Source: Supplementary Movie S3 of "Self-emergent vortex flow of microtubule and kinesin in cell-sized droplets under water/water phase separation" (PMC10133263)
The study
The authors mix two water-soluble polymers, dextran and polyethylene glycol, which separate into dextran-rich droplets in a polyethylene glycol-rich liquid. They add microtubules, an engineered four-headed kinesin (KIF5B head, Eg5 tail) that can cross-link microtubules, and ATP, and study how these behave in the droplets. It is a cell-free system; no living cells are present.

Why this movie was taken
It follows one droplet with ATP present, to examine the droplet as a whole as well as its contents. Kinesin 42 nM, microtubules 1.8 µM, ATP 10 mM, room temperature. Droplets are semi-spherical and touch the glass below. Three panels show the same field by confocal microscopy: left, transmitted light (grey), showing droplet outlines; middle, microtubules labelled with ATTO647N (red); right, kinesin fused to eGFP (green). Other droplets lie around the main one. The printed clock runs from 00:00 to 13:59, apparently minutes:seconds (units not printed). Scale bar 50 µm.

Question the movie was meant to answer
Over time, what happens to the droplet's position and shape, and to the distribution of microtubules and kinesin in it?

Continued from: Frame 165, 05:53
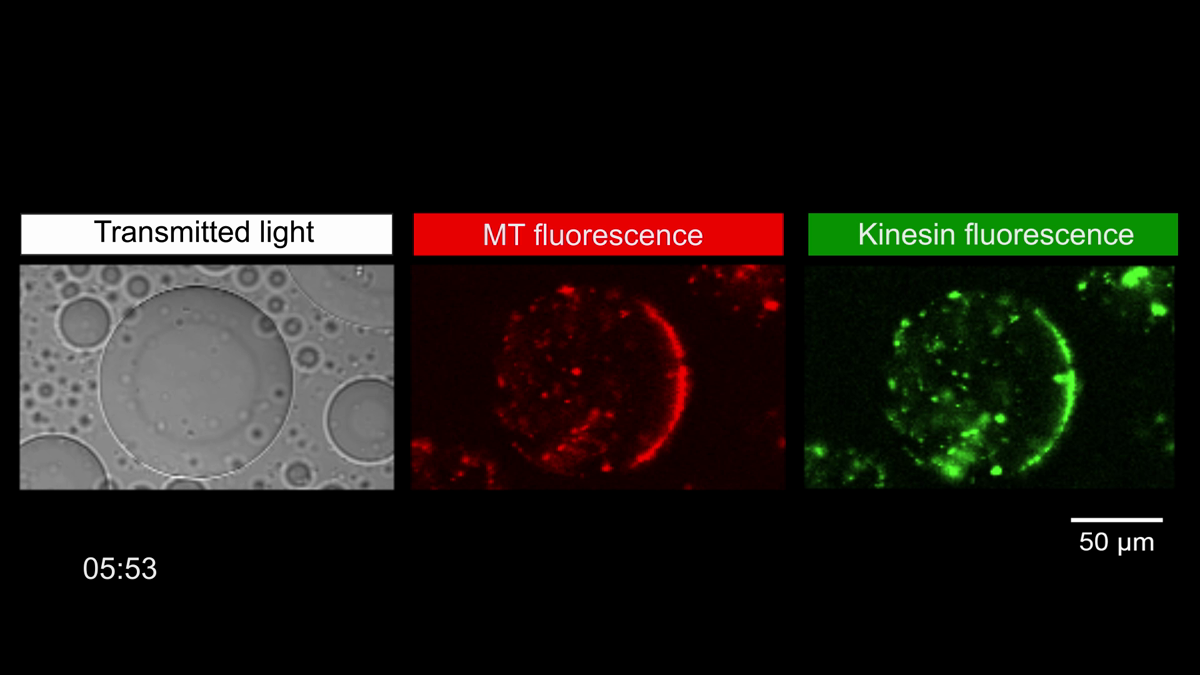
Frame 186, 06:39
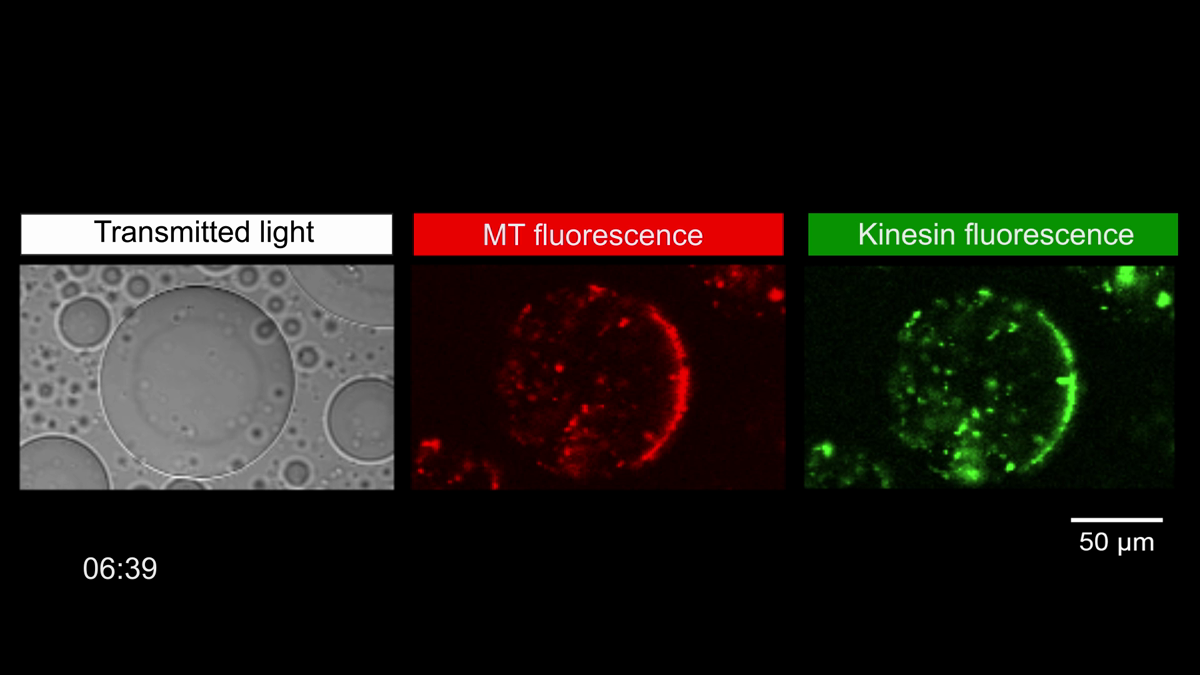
The recirculation continues and is emptying the droplet's side opposite the band. A kinesin clump on the upper rim runs about 16 µm or more toward the band (roughly 0.35 µm/s or more) and one on the lower rim about 7–9 µm, while the central microtubule punctum retreats another 10 µm or so. The far rim loses much of its beaded kinesin, some of it apparently swept forward and some perhaps out of focus. Near the band's upper end, two rod-like kinesin assemblies edge inward, as expected where rim flow turns back.

The large neighbour shows the same pattern: a clump along its interface moves about 17 µm forward as a bulky one deeper inside drifts some 5 µm back. In the liquid just outside the main droplet, specks beside its rear flanks drift toward the band at up to 0.1 µm/s, yet specks in front of the band drift slowly backward along the rim. A single uniform stream would not produce both directions. Stress generated at the interfaces, by motors or by a composition gradient, fits better, though neighbouring droplets also stir this liquid.

The band is nearly stable: its ends draw in about 3 µm, and its notch and inward kinesin spur persist. The outline creeps by 1 µm at most and stays round.

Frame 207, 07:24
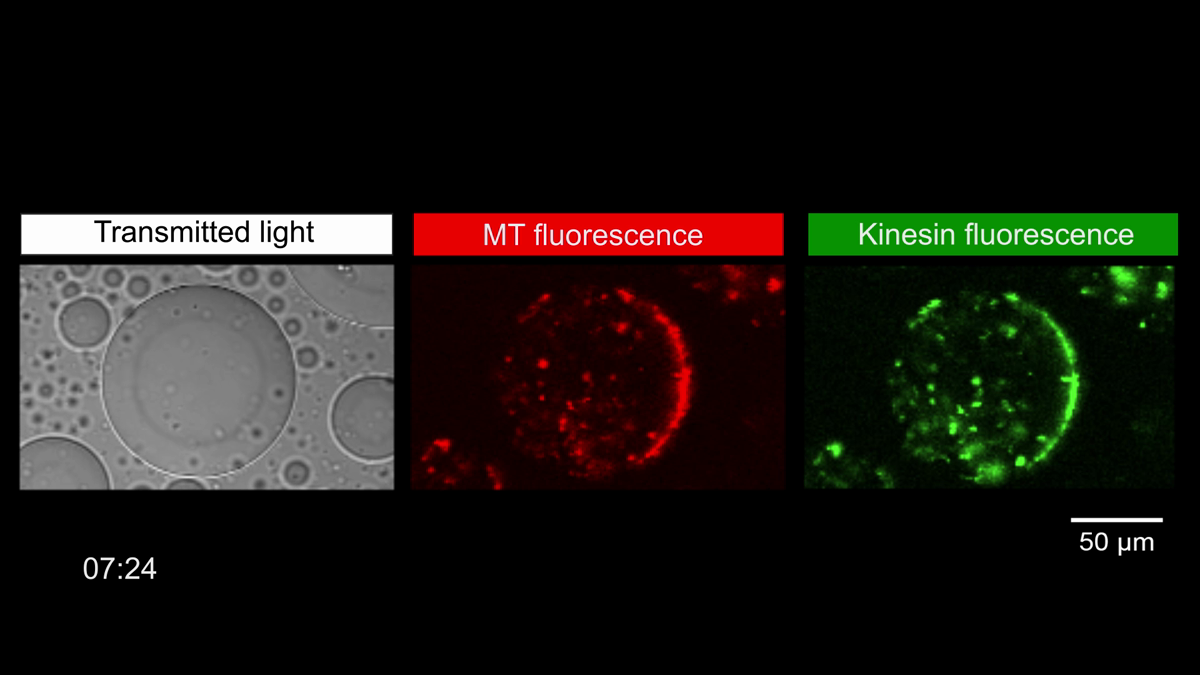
The rim flow is now delivering material to the band, so the band begins to grow by addition. A motor–microtubule clump on the upper rim advances steadily by about 15 µm (roughly 0.3 µm/s) and nears the band's upper end. Microtubules and dim kinesin bridge most of the remaining gap, probably as trailing bundles are pressed into the cap. The lower-rim clump moves only about 6 µm and remains just separate.

Farther back, a compact clump on the upper rim travels some 12 µm and becomes a string roughly twice as long. Accelerating interfacial flow could stretch it, although motor sliding or neighbouring bundles joining it would look similar. Central puncta meanwhile move 6–9 µm the opposite way, so recirculation persists.

The band's spur holds its place, as expected if it is anchored in a dense, cross-linked network. The droplet creeps by about 1 µm and stays round. Accumulation by transport fits this interval better than contraction alone, but what drives the flow remains unresolved.

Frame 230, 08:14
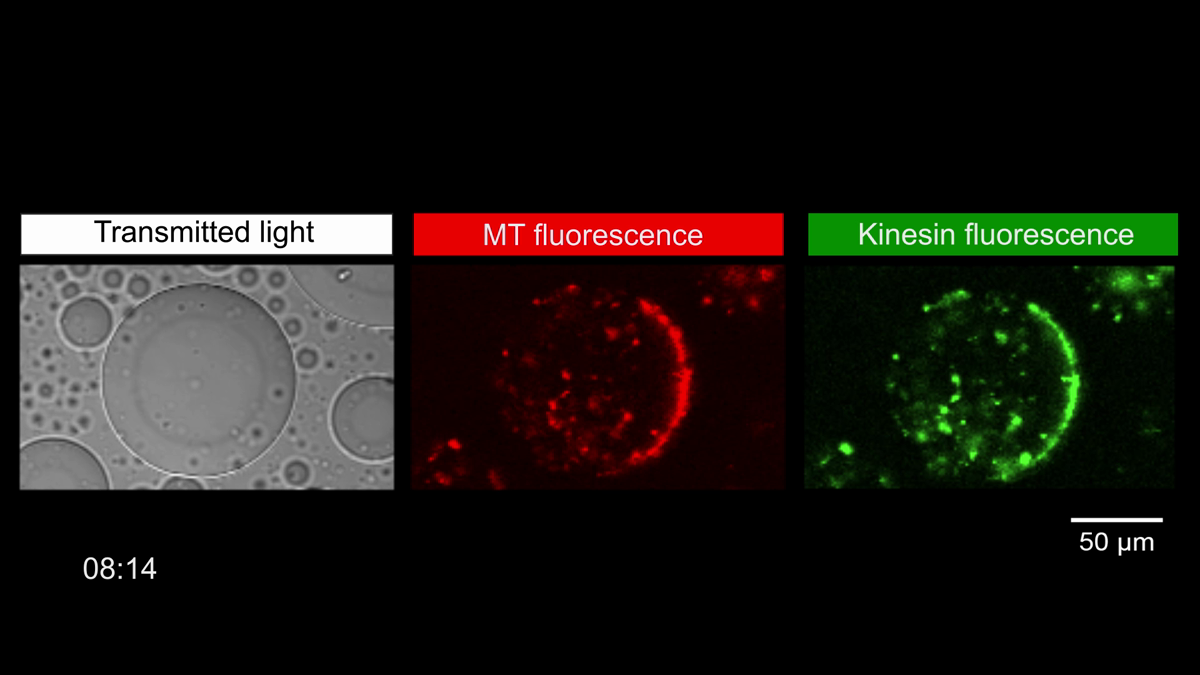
The rim flow is now feeding the band and packing it tighter. The motor–microtubule clump on the upper rim advances steadily by about 13 µm (roughly 0.26 µm/s), and its dim connection becomes a bright, continuous extension of the band. The spur barely moves, so the stretch between them shortens by about 10 µm. Flow could compress this segment against the anchored network; motors sliding its bundles together could add to that.

At the lower end, the compact clump slows to about 3 µm, while diffuse kinesin behind it travels some 8 µm and closes up on it, as expected if material queues against a dense band. The upper-rim string follows about 15 µm forward, while central kinesin puncta retreat some 11 µm, so recirculation persists.

A clump along the large neighbour's interface moves about 23 µm, faster than before, yet the main droplet stays round and essentially still. Vigorous interfacial transport therefore need not propel a droplet, perhaps because contact with the glass resists it.

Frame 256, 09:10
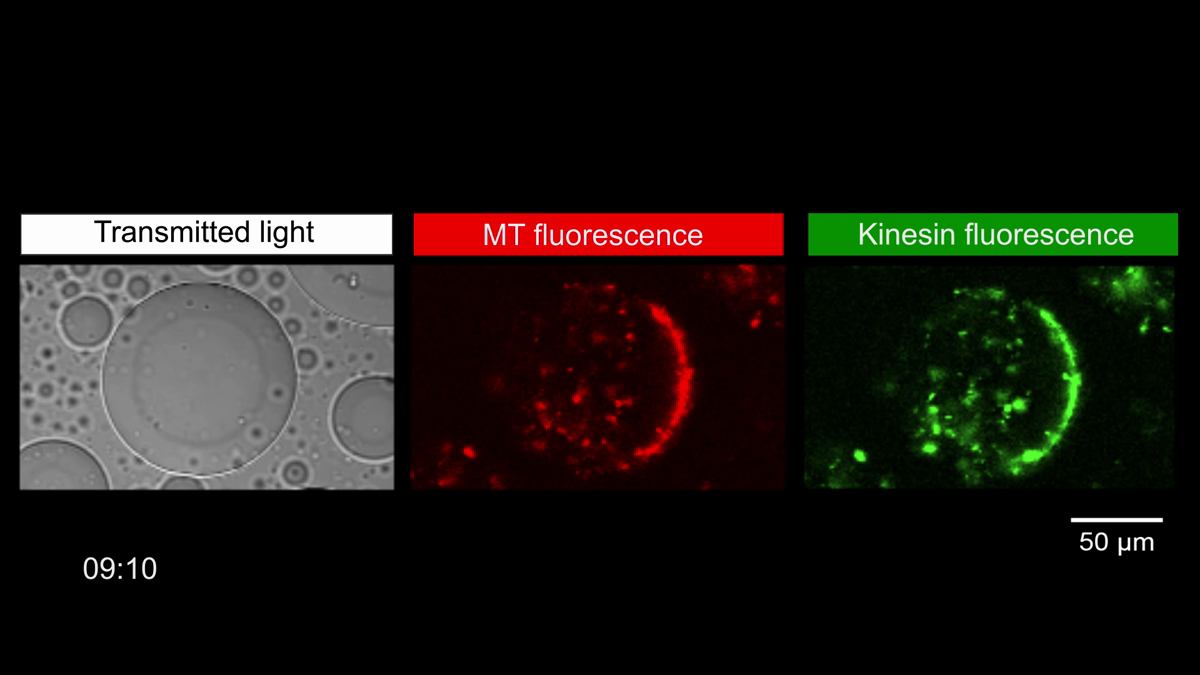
The recirculating flow now shows its turn at the rear, while the band goes on compacting. A kinesin clump near the lower rear flank stops retreating, moves outward, then turns toward the band, travelling about 8 µm in all, as expected where return flow feeds the rim. It also brightens and tightens, by gathering bundles or entering focus. Central puncta still retreat some 4–11 µm, and the upper-rim string advances about 18 µm (roughly 0.3 µm/s).

The newly joined upper end draws in about 6 µm while the spur holds still, so that segment is shortening rather than the band sliding as a whole. At the lower end, the kinesin clump creeps only 3 µm, but it lengthens and becomes continuous with the band as diffuse kinesin packs behind it. Flow compression and motor sliding could both produce this.

The droplet stays round and moves less than 1 µm, so its contents keep polarising with almost no propulsion.

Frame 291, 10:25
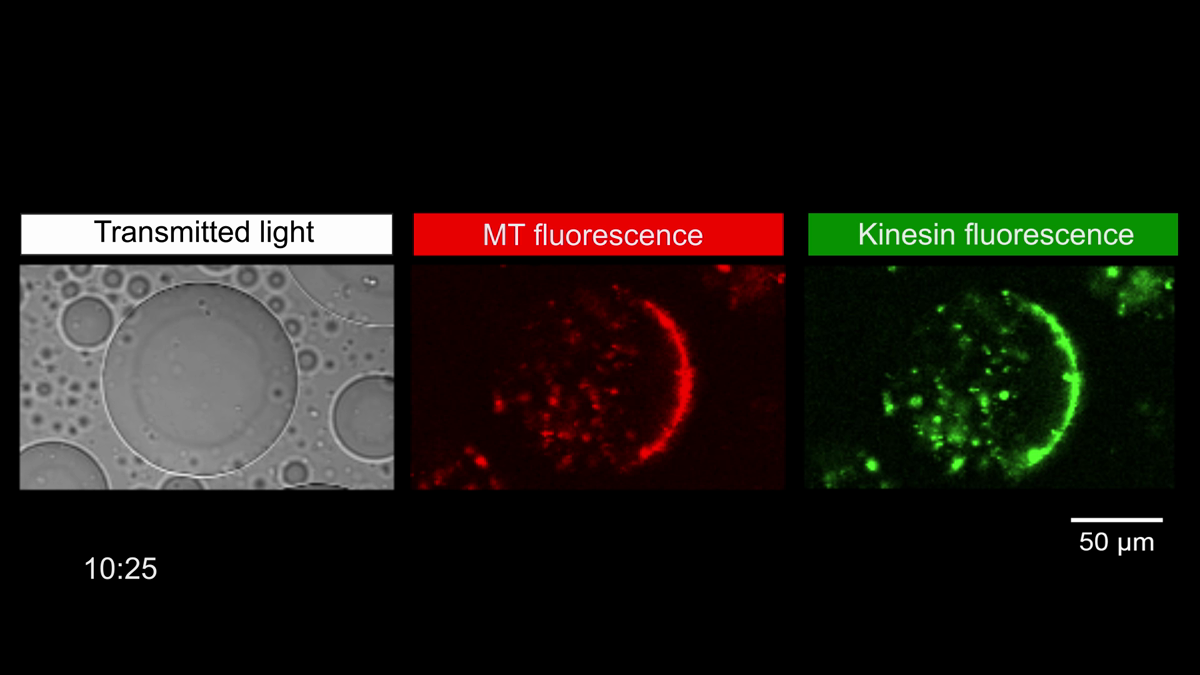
The recirculating flow has delivered a second load to the band. The string on the upper rim runs about 27 µm forward (roughly 0.36 µm/s), reaches the band's upper end around 10:00 and becomes a tapering extension of it, with microtubules following the kinesin. The band therefore lengthens again by accretion, showing that its length reflects supply as well as compaction. The lower end advances only a micrometre or two as diffuse kinesin closes up on it, probably because it is already jammed.

Behind it, the clump that turned at the rear is now carried about 17 µm along the lower rim toward the band. Central puncta still retreat by 8–13 µm, while one nearer the rear slows. At the extreme rear, a hazy patch slides about 11 µm down the rim and sharpens in both microtubules and kinesin as it condenses or enters focus. Return flow is probably spreading outward there and feeding the rim.

The droplet stays round and barely moves. Transport now dominates, but this does not identify what drives it.

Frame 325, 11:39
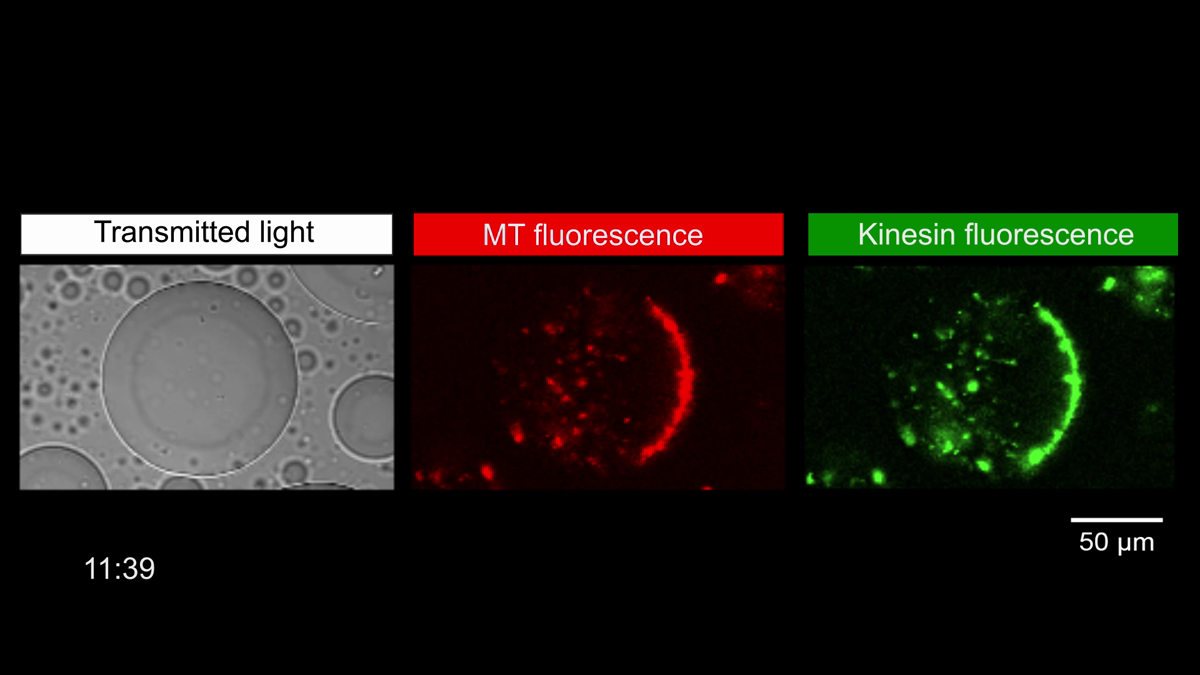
The main droplet absorbs a neighbour without losing its internal organisation. A droplet about 27 µm across beside its rear upper flank slides roughly 8 µm onto it between about 10:25 and 10:53, until the two outlines overlap in projection, and by 10:56 it has gone: the two have coalesced. The outline is round again within seconds, as interfacial tension would ensure. The neighbour carried little visible microtubule or kinesin signal. Its volume does show: the main droplet widens by about 0.8 µm, close to the 2% or so expected, and its centre shifts by about half a micrometre toward the absorbed droplet.

Circulation continues through the merger at a similar pace. An upper-rim kinesin clump runs about 20 µm toward the band, the rear-rim assembly slides about 22 µm down the rim, and the bright central punctum retreats about 18 µm. So fusion neither drives nor noticeably disrupts the flow.

The band's tapering upper end draws in steadily by some 18 µm while its spur stays put, so the newly delivered bundles are compacting against anchored network. In the interior, kinesin and microtubules form a thin beaded string, probably stretched by return flow or motor sliding. Apart from the shift caused by fusion, the droplet barely moves.

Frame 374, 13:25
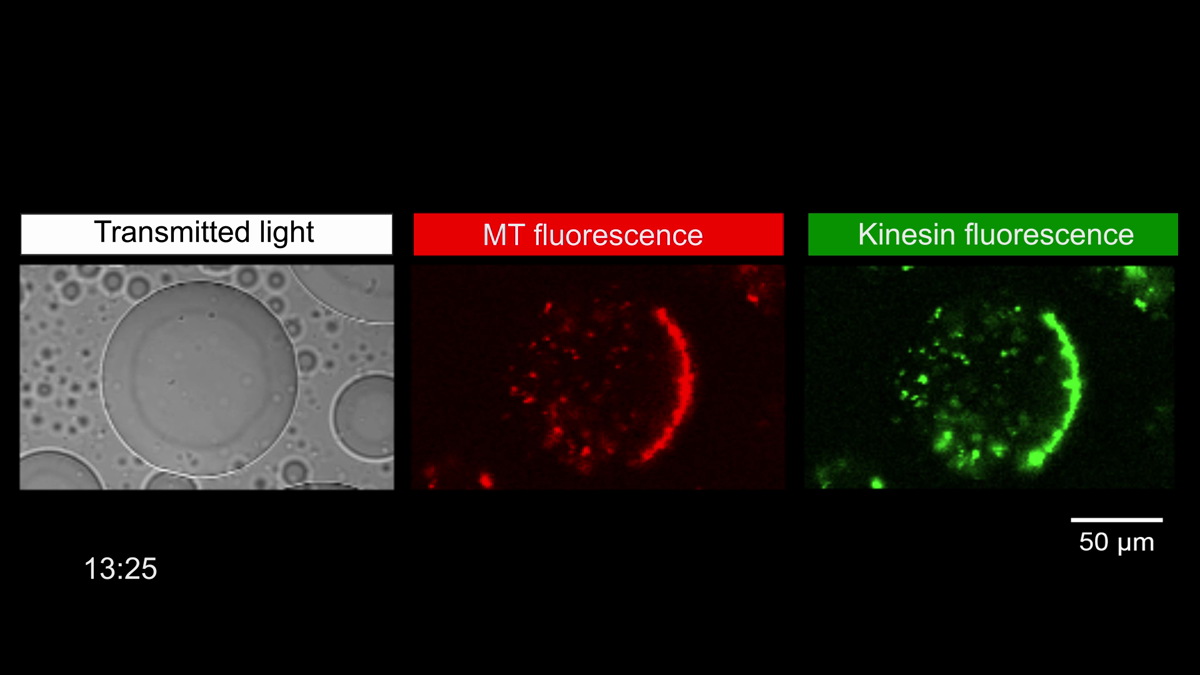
The band is approaching its compacted limit while circulation continues. Its upper end draws in about 9 µm, mostly before 12:50, then nearly stops as its tip becomes blunt and bright in both microtubules and kinesin. The spur and lower end stay fixed, so the last delivered bundles have probably packed against the anchored network.

Delivery does not guarantee capture. The lower-rim kinesin clump advances about 8–11 µm, stalls just short of the band, then moves some 5 µm or more inward and dims. Flow probably turns inward ahead of the dense end and lifts the clump off the rim. The next upper-rim clump runs about 24 µm, still unattached.

Supply from the rear has not stopped. The assembly that slid down the rear rim loosens into a hazy microtubule–kinesin patch and is carried a further 35–40 µm around the lower rim toward the band, at roughly 0.35 µm/s, passing outside a hazy interior patch that resolves into clumps.

The central punctum retreats about 28 µm (roughly 0.26 µm/s), and the beaded string travels with it while shortening and tilting, by motor pulling, breakage or leaving focus. The droplet stays round and stationary.

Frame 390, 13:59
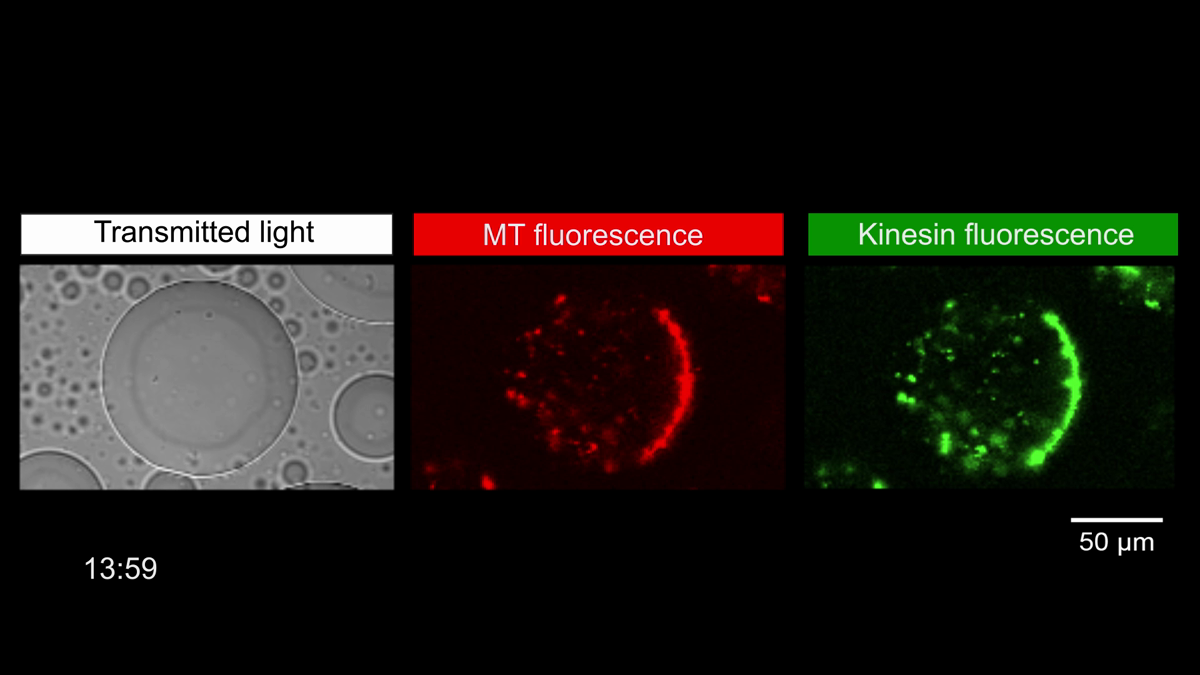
The band has reached a stable, compact state for now, while the circulation that feeds it runs on at much the same pace. Both ends and the spur of the motor–microtubule band stay within about 1 µm. The upper-rim clump that was nearing the band manages only 3–4 µm, drifting inward and dimming about 15 µm short of it, which supports flow turning inward before the dense cap. On the lower rim, one hazy kinesin clump also spreads inward without joining, but the diffuse microtubule patch from the rear keeps advancing along the interface by roughly 15 µm and is still short of the band. Whether the cap would accept it is not seen.

The rest of the loop still runs. Central puncta retreat 5–8 µm (roughly 0.15–0.25 µm/s), and a rear-upper clump travels about 8 µm along the rim. A kinesin clump reaching the rear slows from about 0.25 to below 0.1 µm/s beside a brightening, almost stationary one, as expected where return flow stagnates before spreading along the rim.

The droplet stays round and still. Its contents have polarised into a cap with little propulsion; whether motors drive that flow cannot be settled without an ATP-free control.

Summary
Dextran-rich droplets hold microtubules and a four-headed kinesin, which probably cross-links them into motile bundles. Circulation is already running at 00:00: rim clumps converge on an interfacial arc at about 0.2 µm/s while central puncta retreat at about 0.15 µm/s. This loop persists to the end, reaching about 0.3 and 0.2–0.25 µm/s. It sweeps bundles into a cap: the band covers roughly 135° of the rim at 03:16, 115° at 05:53 and 105° at 13:59. Clumps join its upper end around 08:14 and 10:00, then compact against it.

The droplet, 104–106 µm wide, drifts 2 µm sideways by 01:50, then creeps about 6 µm toward the cap, mostly between 02:39 and 07:24. It fuses with a small neighbour at 10:53–10:56, widening by 0.8 µm, without losing this organisation. Motor contraction, flow compression or both could build the cap.

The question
The movie answers the descriptive question clearly, the cause only partly. The droplet moves slightly and intermittently toward the cap; 02:39, 07:24 and 13:59 show the shift and its near stop. Its outline stays round apart from the brief merger, but a faint inner ring, probably its contact with the glass, widens from about 56 to 75 µm, suggesting slow spreading. Microtubules and kinesin remain largely co-distributed: a long arc and scattered clumps become a shorter, thicker cap, whose kinesin signal roughly doubles and microtubule signal rises by about a third, while signal at the rear roughly halves. With no ATP-free control and one optical section, the movie cannot show that motors cause the polarisation, flow or displacement.

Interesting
1. The main droplet and a large neighbour circulate in matching directions, and in the paper's Movies S1 and S2 most measured rims also end up brightest on the same side of the image. That suggests a shared bias. Yet specks outside drift toward the cap beside the rear flank and backward in front of it, which a uniform stream would not produce. In Movie S4, with twice the microtubules and the same ATP, rims stay complete, so ATP alone is not enough. A composition gradient or tilt might set the direction while motors supply stress. I am confident of the circulation, not its cause. Track beads inside and outside, with and without ATP or motors, and rotate the chamber.

2. The droplet on the cap side moves the same way by roughly 10 µm, in steps that partly coincide with the main droplet's, while several small droplets stay put. Hydrodynamic coupling or size-dependent adhesion could explain this. I am moderately sure of the pattern. Compare isolated and paired droplets on glass with altered wetting.

3. The cap accepts early clumps, but two late ones stall or turn inward just short of it, while its spur stays fixed; another load is still arriving at 13:59. The cap may be a jammed, cross-linked network. This is tentative, since clumps also leave focus. Photobleach stripes across it, image in 3D, and vary motor concentration.

